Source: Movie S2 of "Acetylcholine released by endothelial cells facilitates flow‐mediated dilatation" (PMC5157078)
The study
The authors image large fields of endothelium in intact arteries from adult male Sprague-Dawley rats, expose them to fluid flow, and use drugs to test how the endothelium detects flow and passes the signal on.

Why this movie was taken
It is part of the basic description of endothelial calcium under flow, here in a small artery (second-order mesenteric) to set beside the carotid artery. The artery is cut open and pinned flat, lumen side exposed (en face). The endothelium is loaded with the calcium dye Cal-520/AM (greyscale, brighter when calcium rises). No drug is mentioned for this movie. Wide-field fluorescence, single panel, recorded at 10 Hz. The file opens with a title card; then a clock in seconds is at top right, reading 59.6 s in the last frame. Flow of physiological saline (1.5 ml/min) is switched on at about 15 s; a "Flow" label is at top left. Scale bar 50 µm.

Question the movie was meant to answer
Does calcium in mesenteric artery endothelial cells change when flow is applied, and if so when, in which cells and with what pattern over time?

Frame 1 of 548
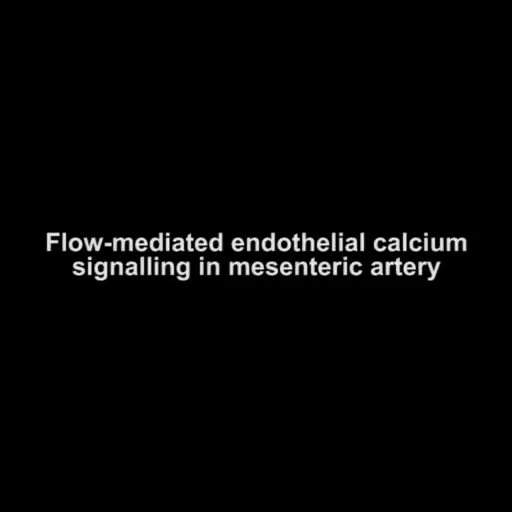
The endothelium of a small mesenteric artery is a single sheet of flat cells, joined edge to edge and coupled by gap junctions, lying on an elastic lamina above the smooth muscle. Blood drags on its luminal face, and the cells convert that shear stress into a rise in cytosolic calcium. In endothelium generally, this calcium can come from the endoplasmic reticulum through IP3 receptors or from outside through plasma membrane channels. It activates nitric oxide synthase and calcium-gated potassium channels, which relax the underlying muscle; in resistance arteries like this one, the hyperpolarising route is usually prominent.

Here the artery is opened flat, so saline can flow directly over the exposed cells while Cal-520 brightens wherever calcium rises. With the muscle no longer under pressure, the experiment isolates the endothelium's calcium response: whether flow triggers it, how soon, whether all cells or only some respond, and whether calcium rises once, oscillates or spreads between neighbours.

The frame is only a title card, so no cell is visible yet and the resting state cannot be judged. The roughly 15 s before flow should supply the baseline, including any spontaneous calcium activity, against which a flow response must be measured.

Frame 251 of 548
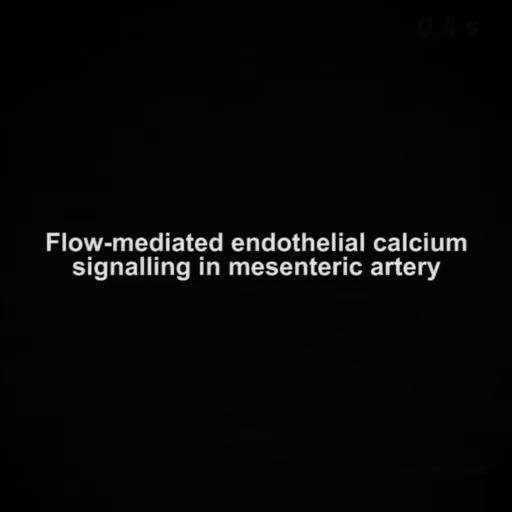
The endothelium is still at rest, about 15 s before saline flow begins, but its calcium cannot be read yet. The recording is only fading in beneath the title, with the clock faintly at 0.4 s and no cell outlines resolved. All the time since the first frame was title card, so no stretch of the tissue's behaviour has been missed.

As the fade completes, the whole sheet will appear to brighten; that will be editing, not a calcium rise, so the baseline should be taken once the picture is steady. In unstimulated endothelium of other preparations, pumps on the endoplasmic reticulum and plasma membrane keep cytosolic calcium near 100 nM, while scattered cells fire brief, spontaneous IP3-receptor events. Whether these mesenteric cells are quiet or active in that way before flow remains open.

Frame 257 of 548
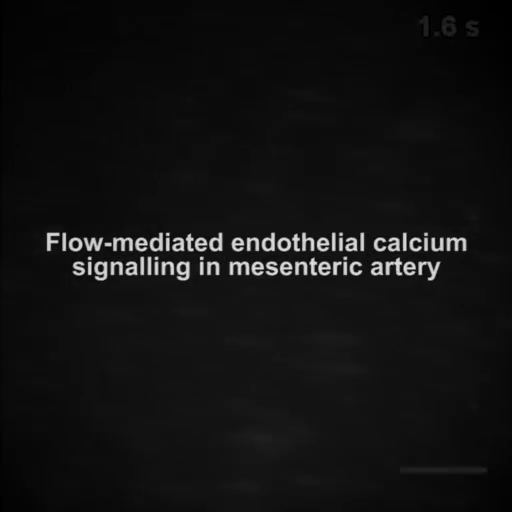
The endothelium is still unstimulated at 1.6 s, and its architecture is starting to emerge: faint, narrow streaks a few tens of micrometres long, all lying roughly parallel, are probably single endothelial cells or parts of them. Arterial endothelial cells generally elongate and align along the vessel axis under sustained blood flow, remodelling their actin and junctions over hours to days. The shared orientation here is therefore probably a record of flow in the living animal, kept after the artery was opened, and the streaks probably mark the artery's long axis.

The whole sheet brightens together and steadily with the clock and scale bar, as expected of the fade-in, so this is no evidence of calcium release. Some streaks are brighter than their neighbours, which could reflect uneven Cal-520 loading, cell thickness or focus as easily as higher resting calcium. No cell can yet be seen to fire on its own.

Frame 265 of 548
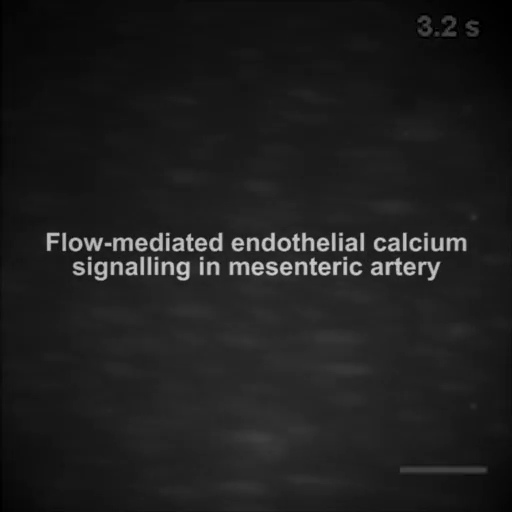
One endothelial cell is probably already signalling by itself between 1.6 and 3.2 s, some 12 s before flow. A small, short cell in the lower right, about 60 µm beyond the neighbouring bright pair toward the right edge, gains on its surroundings by roughly a tenth while the other cells brighten only in step with the clock and scale bar. The shared gain is still the fade-in; a fade cannot lift one cell alone. A spontaneous release through IP3 receptors is the likeliest cause. In unstimulated rat mesenteric endothelium, such events occur in about one cell in eight and depend on stores and IP3 receptors rather than on external calcium (PMC6341391).

More cells are now resolved, and the parallel streaks, roughly 25–35 µm long and under 10 µm wide, extend across most of the sheet. That supports reading them as flow-aligned endothelial cells. The steady differences between the other cells probably reflect dye loading, thickness or focus, and cells behind the title cannot be judged.

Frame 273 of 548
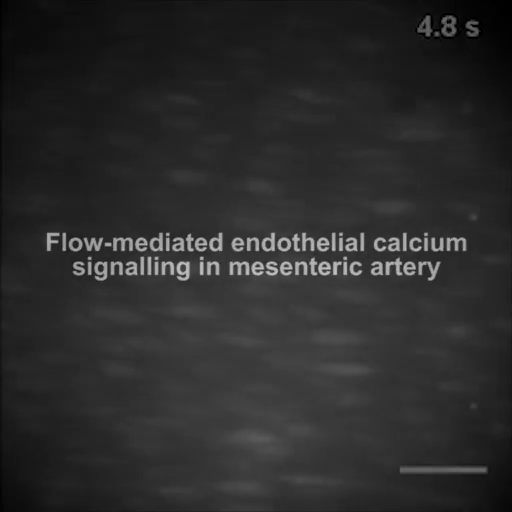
The small lower-right cell reaches the top of its calcium rise at about 3.4 s and has only begun to decline by 4.8 s, still 10 s before flow. It stands roughly 15% above its surroundings throughout, with no neighbour joining in, so its signal stays within one cell; nothing suggests that calcium, IP3 or released ATP is recruiting coupled cells. The plateau outlasts the typical spontaneous event in this vessel, which lasts about a second (PMC6341391), so release or entry is probably being sustained here. Everything else brightens smoothly with the clock and scale bar as the title dims, which is still the fade-in.

The cells also hold their positions, so the underlying muscle is not visibly contracting or relaxing. That steadiness matters because movement out of focus could later mimic a calcium change. Cutting and pinning the artery has therefore not left these cells in widespread firing, but neither is the sheet completely silent.

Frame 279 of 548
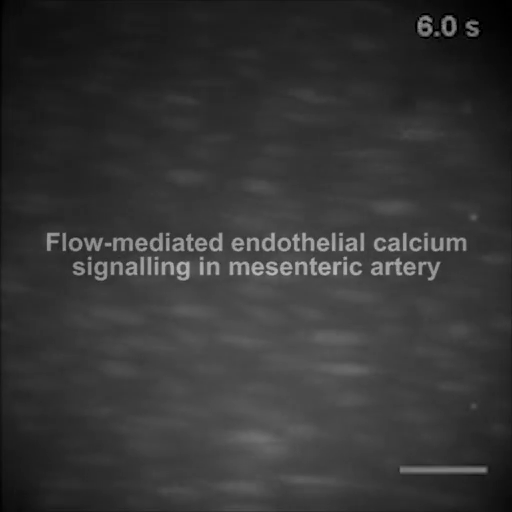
The spontaneously active cell in the lower right is now clearing its calcium, slipping from about 15% to 13% above its surroundings between 4.8 and 6.0 s, about 9 s before flow. So slow a fall suggests that pumps are only just outpacing continuing release or entry. The rest of the sheet's smooth gain in Cal-520 signal still tracks the clock and scale bar as the title dims, so it belongs to the fade-in. The bright group of cells near the lower edge shows a little more detail, but it rises with the sheet and does not flare and decay on its own.

In most cells, several seconds without a release event suggest that leak into the cytosol is balanced by the pumps on the endoplasmic reticulum and plasma membrane. Persistent brightness in those cells still cannot be taken as higher resting calcium, since a single-wavelength dye also reports loading and thickness.

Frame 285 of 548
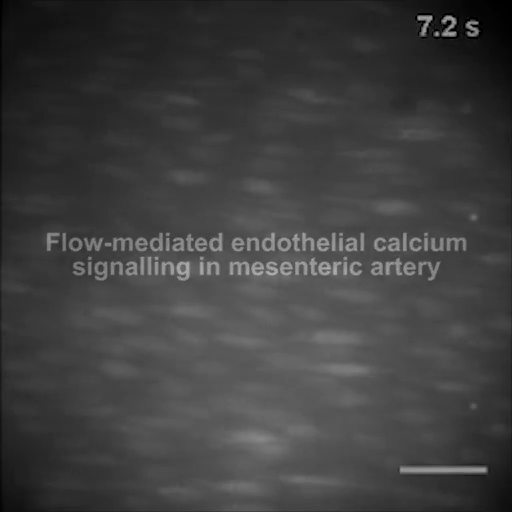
The lower-right cell keeps lowering its calcium from 6.0 to 7.2 s, about 8 s before flow, and is now close to halfway down from its peak while its neighbours stay level. The other flow-aligned cells, including the group near the lower edge, neither rise nor fall apart from the sheet, whose slight shared brightening still accompanies a brighter scale bar and a dimming title.

A decline that stays inside one cell boundary, with no answering rise next door, shows that this much calcium does not by itself recruit coupled neighbours. A brief release from one small cluster of IP3 receptors could still be missed in this blurred wide-field view. Most cells are therefore probably at a steady resting level, with spontaneous activity sparse rather than absent. The useful baseline will be the seconds between the end of the fade and the start of flow.

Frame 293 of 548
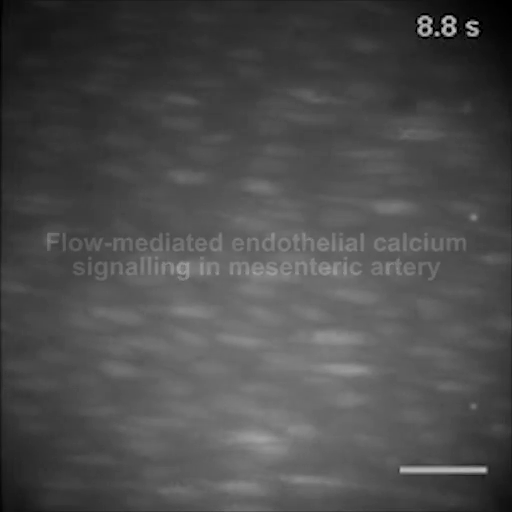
The spontaneous event in the lower-right cell is nearly over by 8.8 s, with about 6 s left before flow: its calcium falls from about 9% to 3% above its surroundings in 1.6 s. From crest to near-rest it has taken more than 5 s, longer than the roughly two-second decay usual for spontaneous events in this endothelium (PMC6341391), so release probably tapered off rather than stopping abruptly. No other cell changes independently.

The cells that stay brightest, including the neighbouring pair right of centre and the group near the lower edge, have done so for several seconds without peaking or decaying. A steady difference in dye loading, thickness or focus is more likely than a release event caught midway, although a sustained higher resting calcium in some cells cannot be ruled out. Each cell's flow response should therefore be judged against its own baseline. A bright cell at rest is not necessarily an active one, and the cell that was active is not the brightest.

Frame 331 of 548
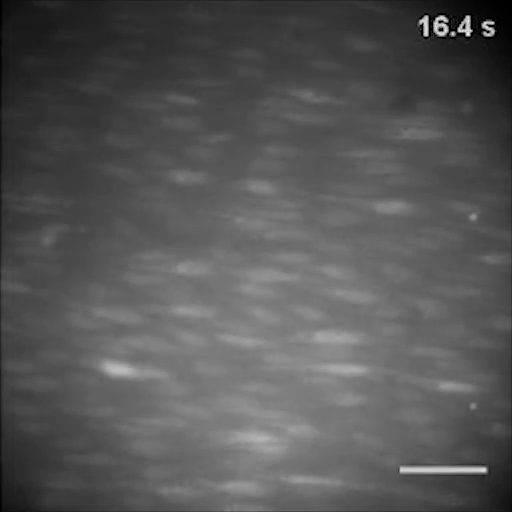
Two endothelial cells, nearly 200 µm apart, now raise their cytosolic calcium. With the fade over, the sheet holds steady from 10.0 to 13.8 s, giving a clean baseline. A cell in the lower left then starts to rise at about 14.4 s and is still climbing at 16.4 s, strongest at one end with a dimmer tail along its axis. The thicker, probably nuclear, part of the cell may simply hold more dye, so the bright end need not be the release site. IP3-receptor release from the endoplasmic reticulum is a likely source, but influx would look similar here.

The second cell, toward the right edge, starts at about 14.8 s and brightens more modestly, while the cells between them stay unchanged, which argues against a wave passing through gap junctions. Both starts fall at or just before the nominal start of flow at about 15 s, and the label is still absent at 16.4 s. They could be spontaneous, like the isolated event seen in another cell several seconds earlier, or the earliest and most sensitive responders to flow.

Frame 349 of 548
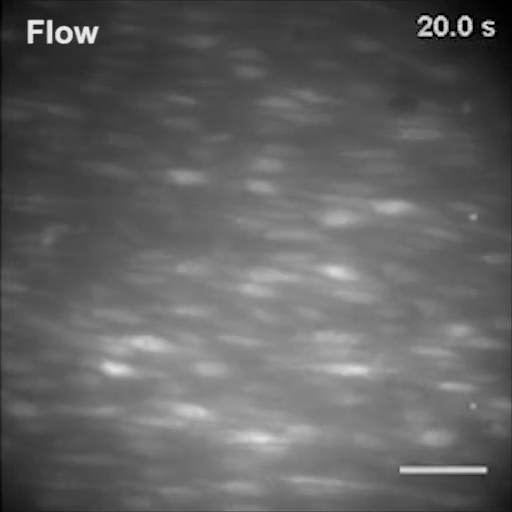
The endothelium now responds to flow, with scattered cells raising calcium one after another. The flow label is on by 17.0 s. One cell below and to the right of the early responder starts to brighten at about 17.2 s, another right of centre by about 17.6 s, and roughly 25–35 cells, some far apart, are clearly up by 20.0 s. They include the lower-right cell that fired spontaneously before flow, which begins again just before 19 s. Each cell's steepest climb takes a second or two, and none of these newly recruited cells has clearly recovered yet.

Many cells in between stay near baseline, and the sheet does not shift, so a change of focus is unlikely. Since all cells lie under the same stream, the staggered start probably reflects differing sensitivity, with IP3-receptor release firing once a cell's own threshold is crossed; influx could contribute. Two cells close to the early responder join in, so local spread is possible, but distant, near-simultaneous starts argue against one travelling wave. The early responder crests near 19.4 s and stays high at its bright end while its tail dims, and its pre-label rise still leaves its trigger uncertain.

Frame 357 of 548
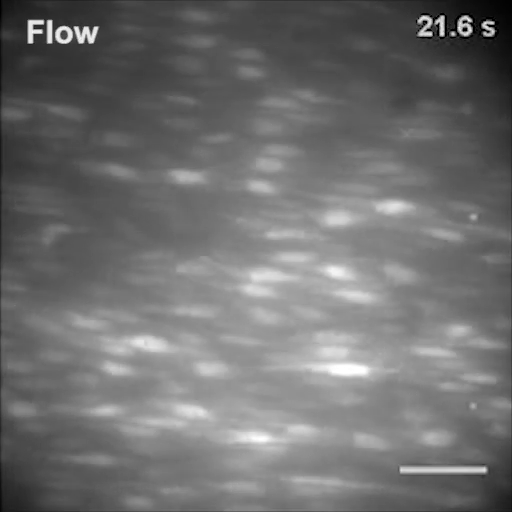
The endothelium is still recruiting cells: between 20.0 and 21.6 s the number that have responded nearly doubles, to about 60, including several at the upper left and around the centre, so responders now lie across most of the sheet. They start at different moments among neighbours still near baseline, and starting time shows no trend along the vessel axis, so no front is sweeping with or against it. This supports separate thresholds, with most cells probably triggering their own release rather than receiving one relayed wave, though local coupling could help.

Amplitude differs too. One cell in the lower right, already rising at 20.0 s, climbs to become the brightest and reaches the display limit by about 21.4 s, probably by regenerative IP3-receptor release; beyond this its true peak cannot be read. Meanwhile the early responder fades while flow continues, and its distant partner near the right edge dips slightly. Pumps are probably outpacing release or influx in these cells, so calcium is starting to fall in some as it rises in others. Whether they will fire again is open.

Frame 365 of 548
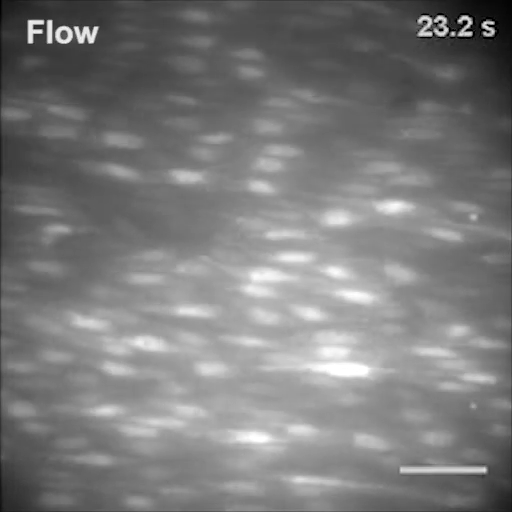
The endothelium is filling in its response between 21.6 and 23.2 s: late cells raise calcium while most early ones stay high, and nearly 90 cells have now responded. Several cells toward the left edge and upper left, near baseline at 21.6 s, are now clearly up. Around the centre, one cell brightens mainly by 22.4 s, while another nearby is still climbing at 23.2 s. These latecomers lie among cells already active and do not light up in sequence, so separate thresholds still fit better than a travelling wave. Cells at the left edge as a whole start no later than the rest, so weaker shear on that side is not needed to explain them.

Recovery is much less synchronous than recruitment. A cell in the lower left clearly dims and one in the upper centre fades, but the brightest cell stays at the display limit. Such holding over seconds suggests continuing IP3-driven release, calcium entry, or both, keeping pace with the pumps. The two cells that rose before the label have both dipped and begun to climb again; this hints at repeated release, but neither has yet completed a clear second peak.

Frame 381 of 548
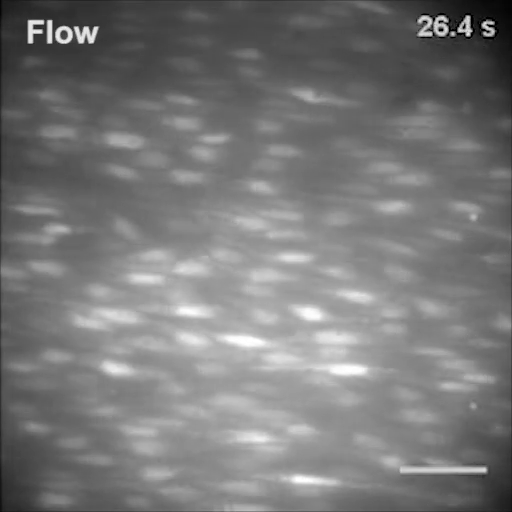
The endothelium reaches its collective calcium peak in this interval, at about 24.4 s, with the sheet's mean signal some 45% above baseline, and then moves into turnover: under continuing flow, many early responders lower their calcium while others reach their peak. The cell right of centre that was bright at 23.2 s has largely faded by 24.8 s, and a neighbouring central pair declines from about 24.2 s onward. Meanwhile a cell just below centre climbs over roughly a second and a half and stays high, and others at the lower left and upper centre rise too. The brightest cell is at last weakening.

The lower-left cell that rose before the flow label now completes a second full rise: it peaked near 19.4 s, dipped by about 22 s and is high again at 26.4 s. Its distant partner near the right edge repeats as well, peaking again near 25 s. Repetitive release in these cells is therefore established. Rising and falling cells lie close together, so neither a drop in flow nor a focus shift explains the declines. More likely, each cell's release ends on its own schedule as IP3 receptors inactivate or stores partly empty and pumps clear calcium. Staggered responses could keep the sheet's overall output steadier than that of any one cell.

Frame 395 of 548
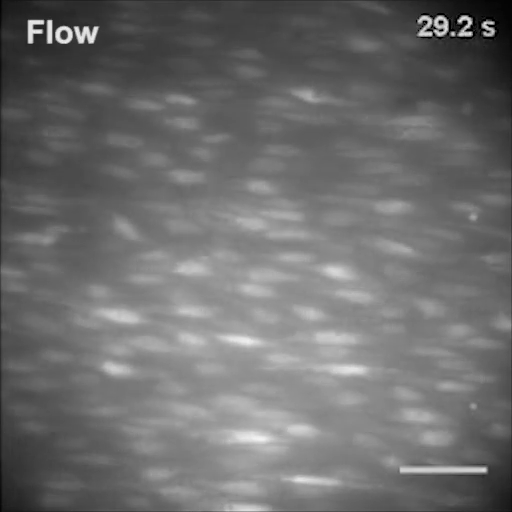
The endothelium is now past its collective peak: clearance outpaces calcium supply in most cells, even though flow continues. Between 26.4 and 29.2 s many bright cells across the centre and upper left dim. One just right of centre falls over about two seconds, a pace similar to the rises seen earlier. So quick a decline implies that the source closes fairly abruptly, as when IP3 receptors inactivate, leaving pumps to clear the cytosol. The haze between cells dims too, probably because this wide-field image sums the blurred light of many declining cells.

A minority moves the other way, and several of these are firing for a second time. The cell right of centre that had faded by 24.8 s climbs steeply again from about 27.4 s, one in the lower right returns from baseline over the same seconds, and one in the lower centre dips and then rebrightens. Others, including some near the top edge, rise for the first time. Bleaching or lost focus therefore cannot account for the general fall. Repetition is no longer confined to the two cells that rose before the label, so it is a feature of the flow response itself, probably from stores refilling while the stimulus persists.

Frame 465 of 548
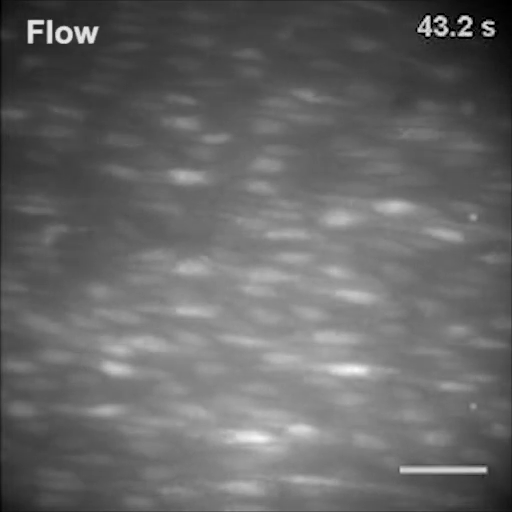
The endothelium has settled into repeated calcium oscillations under steady flow, each cell largely on its own clock. The cell just right of centre peaks around 31 s, falls by 35 s, is high again at 40 s and fades by 43.2 s, a cycle of about 9 s. The bright cell below it is highest at 33–36 s, partly recovers by 39 s, then climbs again by 43.2 s. Others in the lower centre, right and upper left also dip and return. The clocks are not wholly scattered: many cells that first fired at about 22–24 s return together near 33–35 s, probably because the onset of flow started them at a similar time. The sheet's mean signal shows only a weak echo of this.

Other cells peak at different times while neighbours hold steady, which argues against pulsing flow or focus drift. Each probably cycles by itself: calcium release inactivates IP3 receptors, pumps clear and refill the stores, and release restarts while flow keeps IP3 production going. Entry may help sustain this. Not every cell repeats: several left of and below the centre, among the last recruited, fall from their first rise by about 33 s and remain near baseline through 43.2 s. Late, single responders are probably the less sensitive cells.

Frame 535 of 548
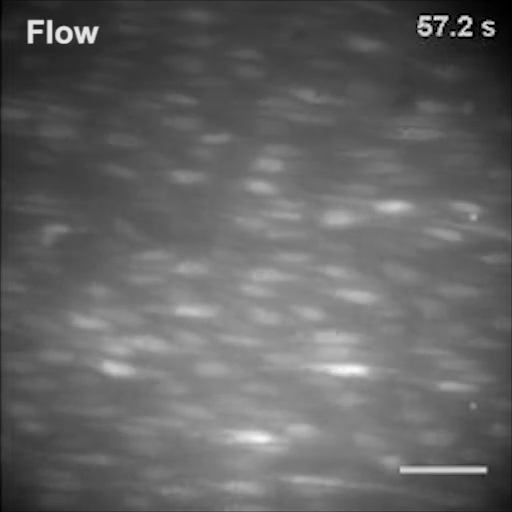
The endothelium keeps cycling calcium some 40 s into flow, so the response is sustained and not just a reaction to its onset. The bright cell in the lower right peaks near 45.6 s, dims by 50.2–52.6 s and is bright again at 57.2 s, so its peaks lie roughly 10–12 s apart. The cell right of centre that had cycled every 9 s returns only weakly, near 51 s, after about 11 s, so its rhythm is slowing. Cells at the upper left, recruited later than either, fire again at about 51–56 s, some 14–16 s after their last peaks. Periods probably differ because each cell sets its own rate of IP3 production, store refilling and receptor recovery; the late starters being also the slow cyclers suggests that one property, sensitivity, governs both.

Two adjacent cells at the upper right are informative: both fall by 47.8–50.2 s, but one recovers by 52.6 s while the other is clearly back only at 57.2 s. Coupling therefore does not lock them together, though a delayed influence is possible. Meanwhile a central cell peaks at 52.6–54.8 s as the lower-right cell is only recovering, and other cells change little. No region has dropped out, and the sheet as a whole has not returned to rest.

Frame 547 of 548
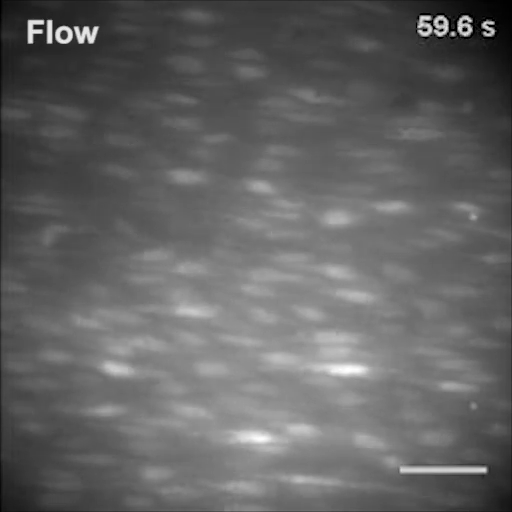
The endothelium is still exchanging active cells at the end of the movie, more than 40 s into flow. From 57.2 to 59.6 s, a cell toward the right edge loses its calcium signal gradually over about two seconds, as expected of pump clearance. Of the adjacent pair at the upper right, the outer cell dims while its neighbour holds, so they remain out of step. Meanwhile several cells in the lower part of the sheet rise, most clearly by 58.8 s, spread over about 150 µm. Their similar timing could be chance or loose local coupling; I see no front passing between them.

Flow therefore coincides with a widespread calcium response that starts within seconds, recruits cells at different times, and continues as unsynchronised signals, some repeating and some sustained. IP3-driven release remains the probable engine, but without a drug, its source cannot be separated from entry. The few seconds of clean baseline also leave slow spontaneous activity poorly measured.

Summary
The endothelium of this artery is a sheet of coupled, flow-aligned cells that turns the drag of flow into cytosolic calcium, which elsewhere drives nitric oxide production and hyperpolarisation to relax the muscle. Before flow nearly all cells were quiet, but one lower-right cell fired alone, cresting near 3.4 s and recovering by about 10 s beneath the fade-in. From 14.4–14.8 s two cells nearly 200 µm apart rose, before the flow label appeared at 17.0 s. From about 17.2 s scattered cells joined: roughly 25–35 by 20.0 s, about 60 by 21.6 s and nearly 90 by 23.2 s, without a travelling front. The sheet's mean signal peaked at about 24.4 s, some 45% above baseline, then fell while other cells were still rising. Repeated firing was clear in single cells by 26.4 s and continued to 59.6 s, mostly out of step. Early starters cycled; many late ones fired once. IP3-driven release, ended by receptor inactivation and pumps, would explain these cycles, but its role here is inferred and calcium entry may contribute.

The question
Yes: calcium rises in most mesenteric endothelial cells within seconds of flow. The movie answers this clearly for occurrence, spread and timing, but only partly for cause. Frames 331 (16.4 s) and 349 (20.0 s) bracket the onset; frames 357–381 show cells recruited one by one, with unequal amplitudes. Frame 395 shows the collective decline and the first second peaks after flow in ordinary responders; frames 465–547 show continuing oscillations, typically 9–16 s apart. Three cells were active before the label, and this movie has no flow-off period, so spontaneous activity cannot be fully subtracted. Companion recordings help. Without flow, a mesenteric artery shows only a handful of active sites at a time (Movie S5). In another, flow doubled the mean signal, but after atropine it barely changed (Movie S9). That makes a spontaneous or focus effect unlikely, and implies that muscarinic receptors help relay flow. Cell counts are approximate in this blurred view, and the brightest cell reached the display limit.

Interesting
First, the earlier a cell responded, the more often and faster it fired. All 18 strong responders that started before 19.5 s fired again, about every 11 s, but only about a third of the 27 that started after 24 s did. One property, perhaps receptor number, may set both threshold and rhythm. In the carotid, cells differ widely in their sensitivity to acetylcholine (PMC4836367). I am fairly confident of the pattern, not its cause; repeated flow steps in one field, followed by receptor staining, would test it.

Second, the cells active before the label, including the one that fired alone near 3 s, were among the early and repeating responders. Spontaneous activity may mark the most excitable cells. With only three cells this is tentative; a minute of recording before each flow step would settle it.

Third, many cells returned together near 33–35 s, then drifted apart, and an adjacent upper-right pair recovered several seconds out of step. Flow onset may align the cells' clocks, with gap junctions too weak to hold them in step. I am moderately sure; cross-correlating neighbours with and without a gap-junction blocker would test this.

